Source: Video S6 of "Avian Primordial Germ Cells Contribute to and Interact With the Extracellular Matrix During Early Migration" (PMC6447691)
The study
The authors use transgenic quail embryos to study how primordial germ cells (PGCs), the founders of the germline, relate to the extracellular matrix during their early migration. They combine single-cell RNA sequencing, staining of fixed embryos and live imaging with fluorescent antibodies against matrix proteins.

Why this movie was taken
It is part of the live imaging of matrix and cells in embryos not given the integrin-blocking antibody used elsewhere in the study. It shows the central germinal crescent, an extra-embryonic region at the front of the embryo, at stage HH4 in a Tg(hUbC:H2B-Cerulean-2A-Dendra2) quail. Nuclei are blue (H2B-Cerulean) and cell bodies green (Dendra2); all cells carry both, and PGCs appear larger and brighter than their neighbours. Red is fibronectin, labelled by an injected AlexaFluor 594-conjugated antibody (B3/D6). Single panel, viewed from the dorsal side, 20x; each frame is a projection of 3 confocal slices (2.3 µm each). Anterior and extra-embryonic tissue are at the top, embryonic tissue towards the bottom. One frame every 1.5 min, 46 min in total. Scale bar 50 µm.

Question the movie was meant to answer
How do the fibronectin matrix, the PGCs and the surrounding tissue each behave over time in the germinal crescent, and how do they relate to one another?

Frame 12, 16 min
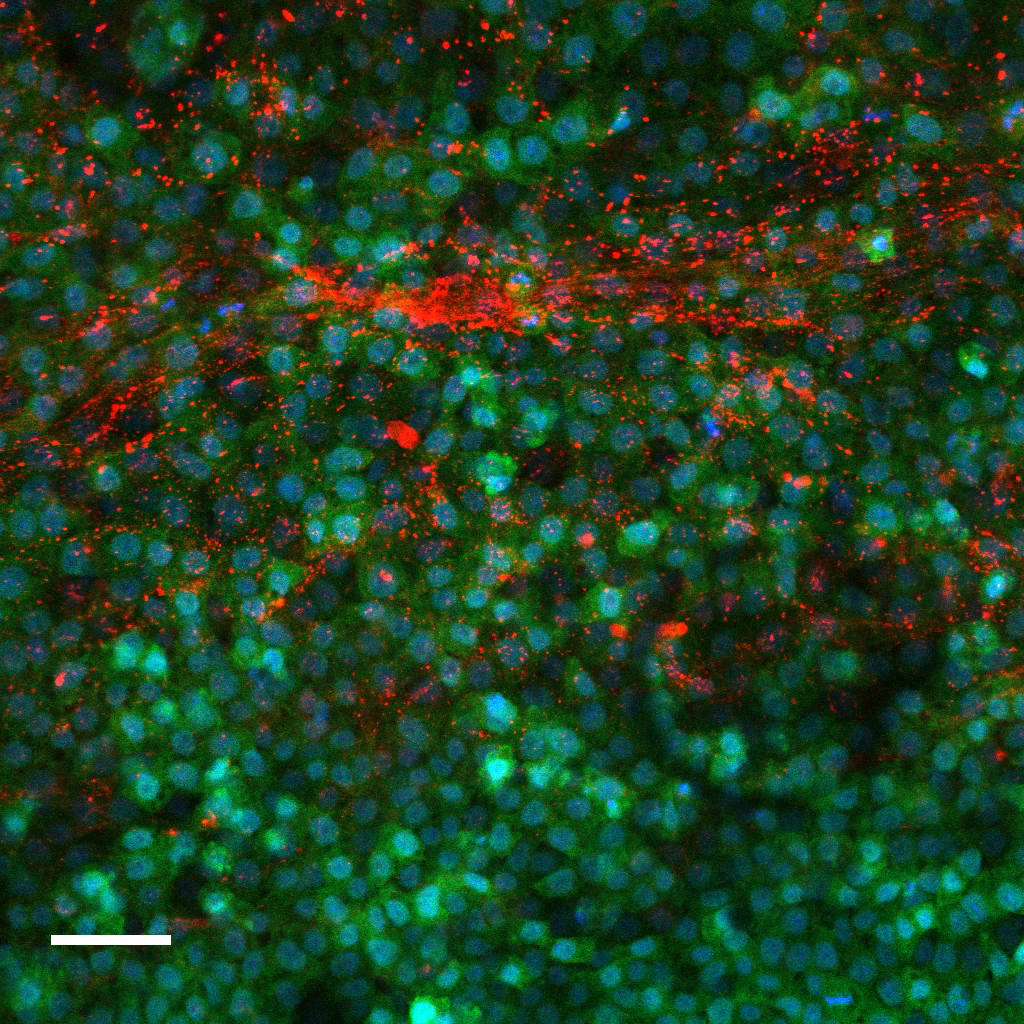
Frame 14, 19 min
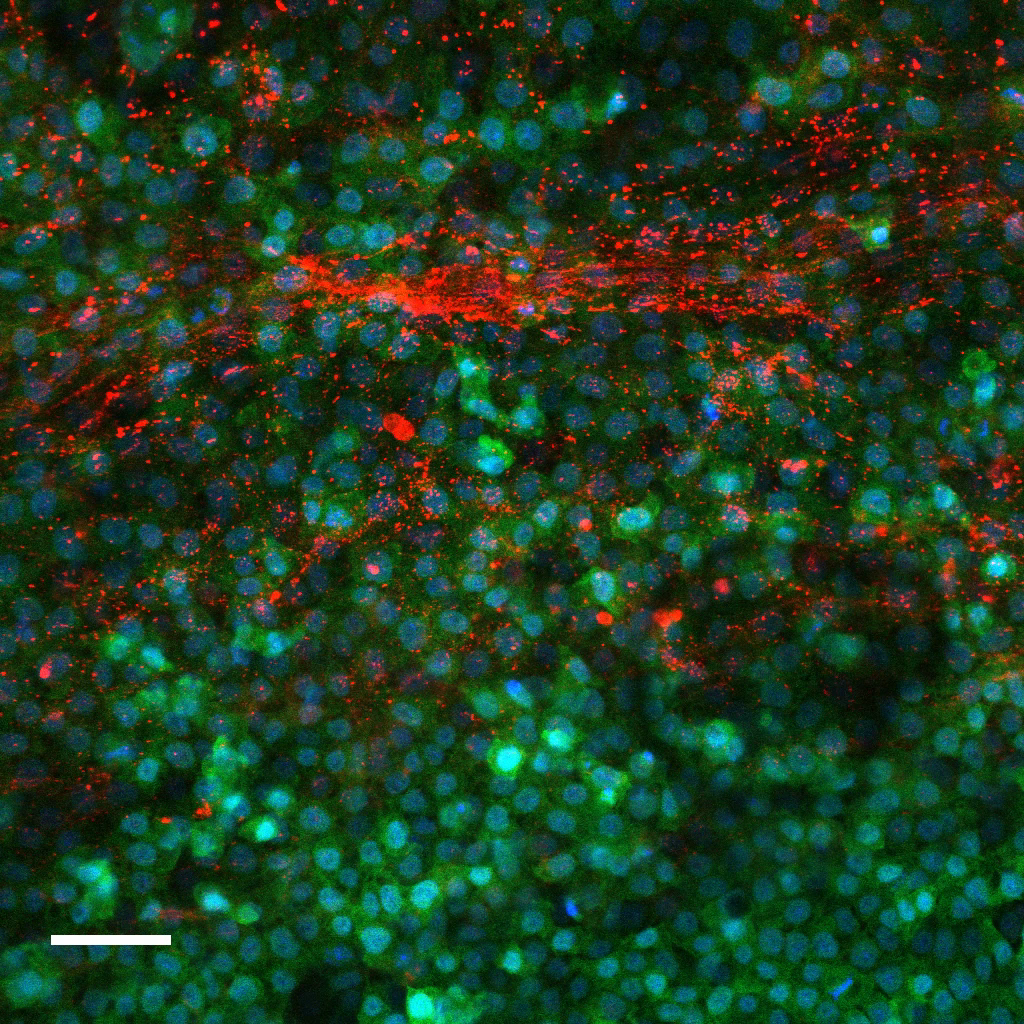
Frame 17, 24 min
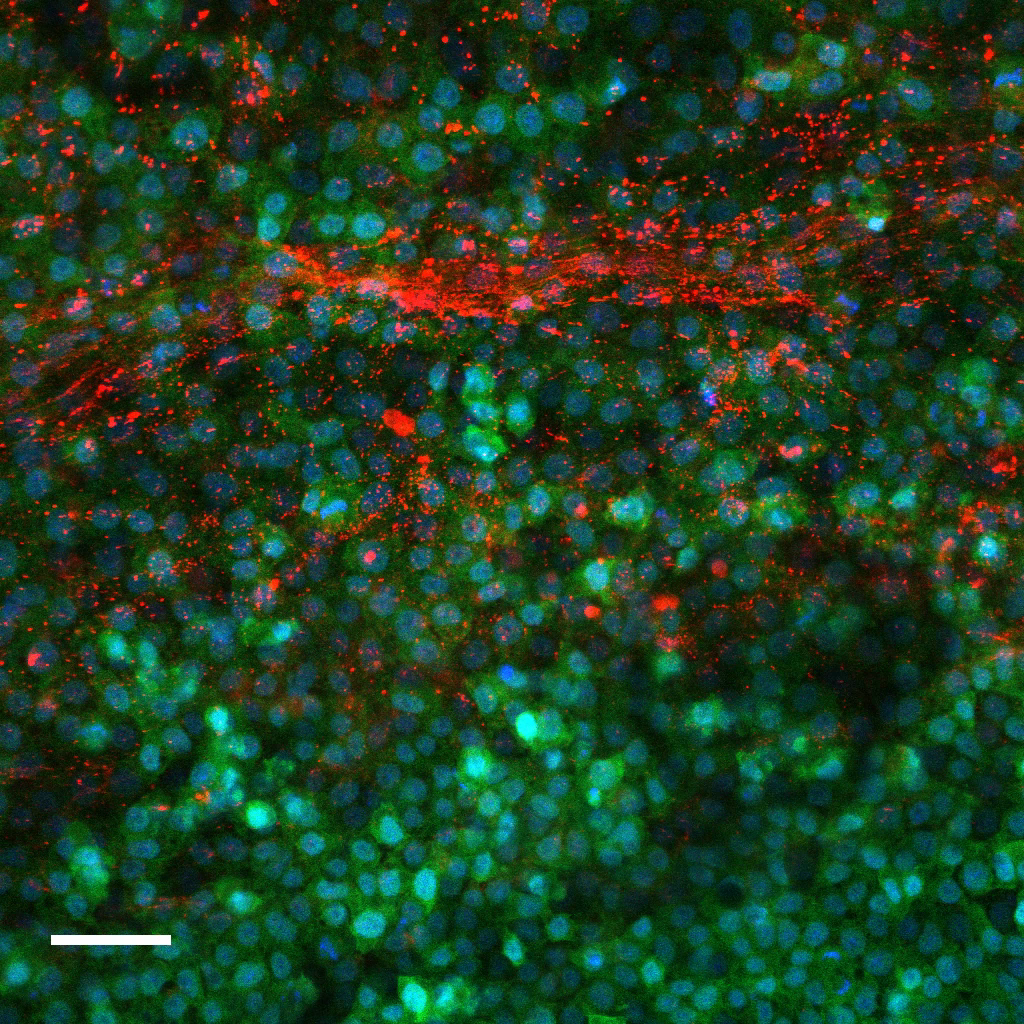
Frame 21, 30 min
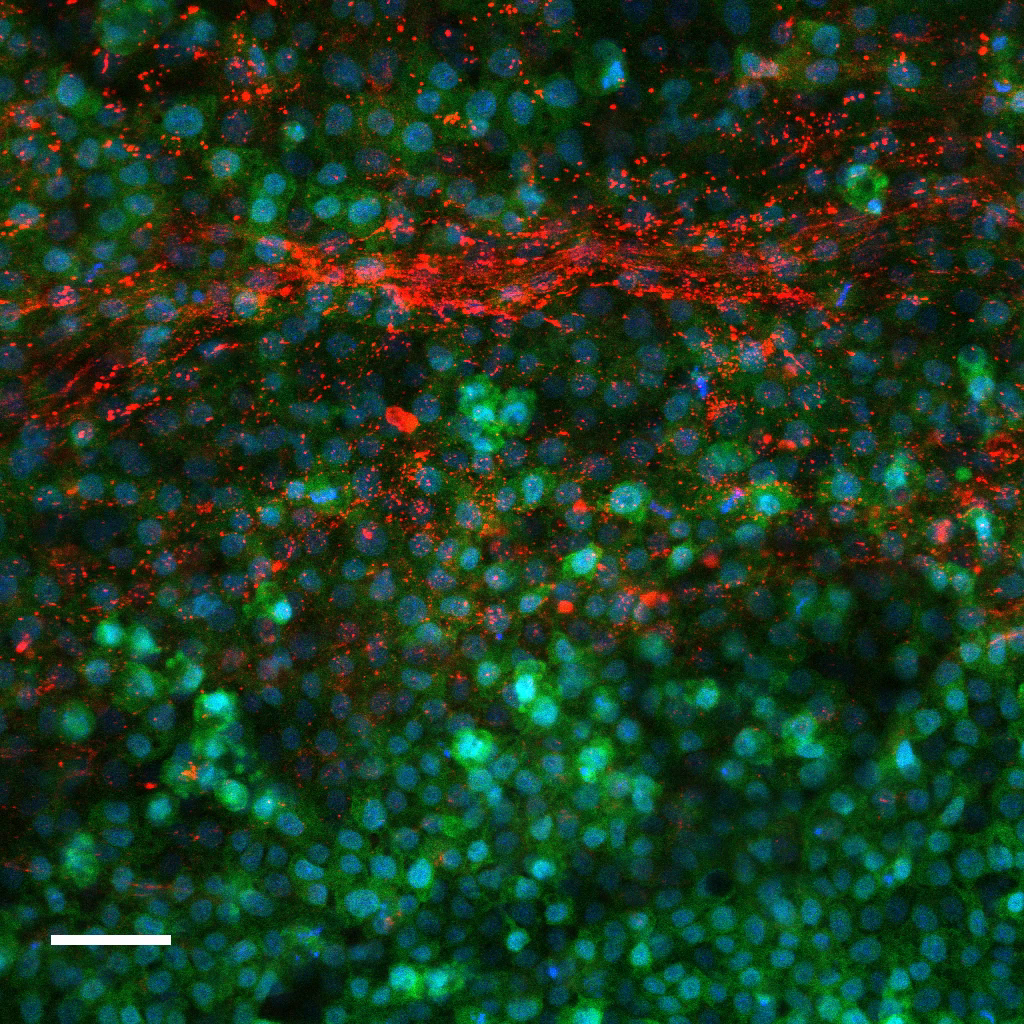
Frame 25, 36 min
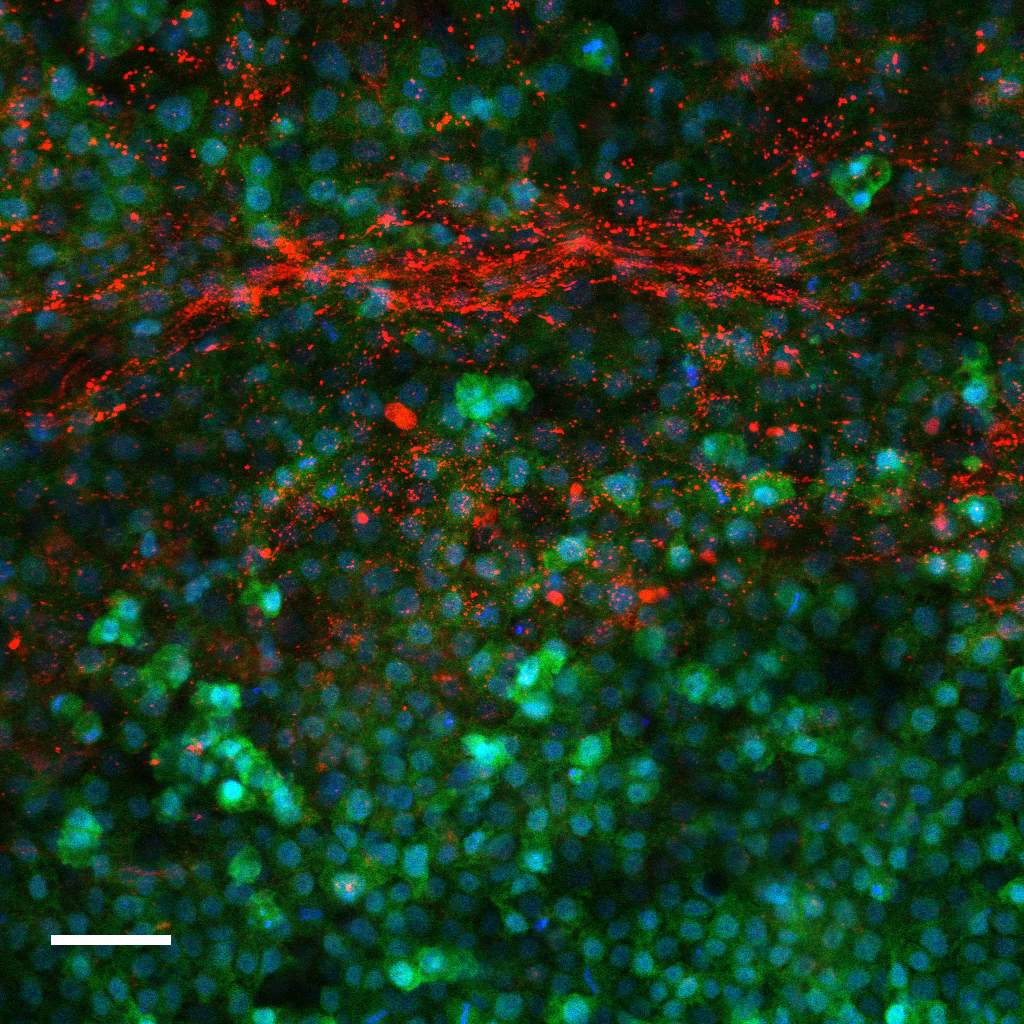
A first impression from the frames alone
A trailing bright cell catches up with cells that retreat, and they compact into one cluster. Seen: bright cells are joined by a curved Dendra2-positive link at about 19 to 21 min. The foremost then moves back against the flow while the irregular cell behind keeps advancing. They meet by about 27 min and become a compact lobed mass that persists to the end. The small net gain therefore describes the front of the group; the irregular cell, if followed into the cluster, advanced much farther. Inference: attraction, a contractile tether or contact-dependent adhesion may assemble candidate PGCs into clusters, with the front cells waiting or being pulled back. Resistance from a slower layer is an alternative.

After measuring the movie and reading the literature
Front bright cells back up and cluster
In one living quail embryo, a small group of bright, probable germ cells came together over about 15 minutes because its front cells backed up against the tissue flow while the cell behind was carried forward with the tissue; whether contact between the cells caused this is not shown, and touching bright cells elsewhere in the movie did not draw together.

The tests that would establish the proposed cause are missing or unfavourable. Depth tracking, a germ-cell marker and cutting the link cannot be done with this projection. The one test available here, whether bright cells joined by green bridges draw together, came out against it: among the most bridged third of other bright pairs, 7 of 128 approached by 5 µm or more and 28 separated.

What is seen is one event in four cells. Germ cells gather in the germinal crescent, often in clumps. Between 19 and 27 min the front cell, A, moved back 12.3 µm, B 7.4 and C 2.6, while nearby nuclei advanced 6.2 µm and the neighbouring fibronectin body stood still. A's residual was the largest of 521 tracked nuclei apart from one probable tracker jump; 35 other bright nuclei showed none on average. Mean spacing fell from 26.0 to 14.9 µm in 15 min, in a group selected because it compacted.

Three parts of the first account need correction. The curved link at 19-21 min joins the front pair to C; the trailing cell D bridges only at 22 min. D travels at about tissue speed, 19.0 against 19.8 µm in frames 12-24, so it closes the gap because the others reverse. D's nucleus remains 10-14 µm behind B while most of its green body leaves view. The compact mass is chiefly A, B and C, and A fades, so overlap in depth may add to it.

Contact is a weak explanation. A and B were already bridged at frame 3 and then parted by 9.4 µm; B and D closed fastest before they bridged; the B-C link thinned while those cells kept approaching. Pair approaches of this size are not rare: 33 of 387 other pair-windows reached 5 µm, the strongest 11.6. Ordinary erratic movement is therefore the best reading (about 50%), ahead of contact-driven coalescence (30%) and layer shear with overlap (20%). Early lagging of A, C and D at the speed of the fibronectin body fits a slower layer, but A's reversal does not.

Sampled views of five other movies gave no clear repeat (0 of 5). The source paper reports clumps and erratic movement against the flow, uses this movie for fibronectin only, and shows clumps in Figures 10-12 without following their assembly. The nearest mechanism found, pulling on germ-cell contacts in the fly, disperses clusters. What is left as new is the description of one assembly event.

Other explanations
1. Contact-associated adhesion or contraction pulls A and B back, about 30%. For: a B-C bridge appears at frames 14-16, B-D contact at frame 16, and A's retreat begins at frames 15-16. Against: B-C weakens at frame 17 while B and C keep closing (15.9 to 12.8 µm by frame 19); the cell that retreats most, A, is linked to B rather than directly to C; bridged pairs elsewhere do not approach; A-B separated while bridged; B-D closed before bridging. Adhesion may still hold the cluster once formed.

2. Slower layer plus overlap in projection, about 20%. For: frames 1-14, A, C and D move -15 to -21 µm, near the red body (-16.5) rather than nuclei (-27.9); A and D's body fade. Against: A retreats 12 µm against the red body too. It can explain the early lag and part of the apparent compaction, not the reversal.

3. Stage drift, splice or saturation: excluded as cause; jerks are shared by the field, neighbours move the other way, green is unsaturated.

4. D is dying or engulfed (small bright irregular nucleus, shrinking body). Not excluded; it concerns D's identity, not A and B's retreat.

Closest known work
Nearest: PMC6447691 (opened; source): same tissue, PGC clumps and erratic motion against the flow. Left as new: one timed event in which front cells reverse and a cluster forms around a passively carried rear cell.
PMC7479147 (opened, passages): Drosophila PGC clusters; myosin-dependent pulling on PGC-PGC contacts with a focus left as tether. Differs: dispersal not assembly, mechanism tested, another animal.
PMC12998503 (opened, passages): mouse PGCs with dynamic actin-rich protrusions in ECM; the passages returned did not describe germ-cell cluster assembly.
PMC7588466 (search result only): E-cadherin friction in zebrafish PGC bleb motility; single cells.
PMC13746570 (search result only): aggregation of chicken PGCs in culture.
Six searches found no live description of avian PGC cluster assembly; they cover open titles and abstracts only.

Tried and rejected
Stage drift or splice; saturation; all bright cells retreating (35 others, median 0.0); slower layer as full explanation; active catch-up by D; bridge predicts approach (came out against it, rho +0.11). Automatic linking capped at 10 px lost A, so patch matching was used; its first run included the scale bar and was repeated with the bar masked and a forward-back check. Only A, C and D passed that check in frames 14-19. One script failed. Not possible with these data: 3D tracking, PGC or membrane labelling, cutting the link, cadherin perturbation.

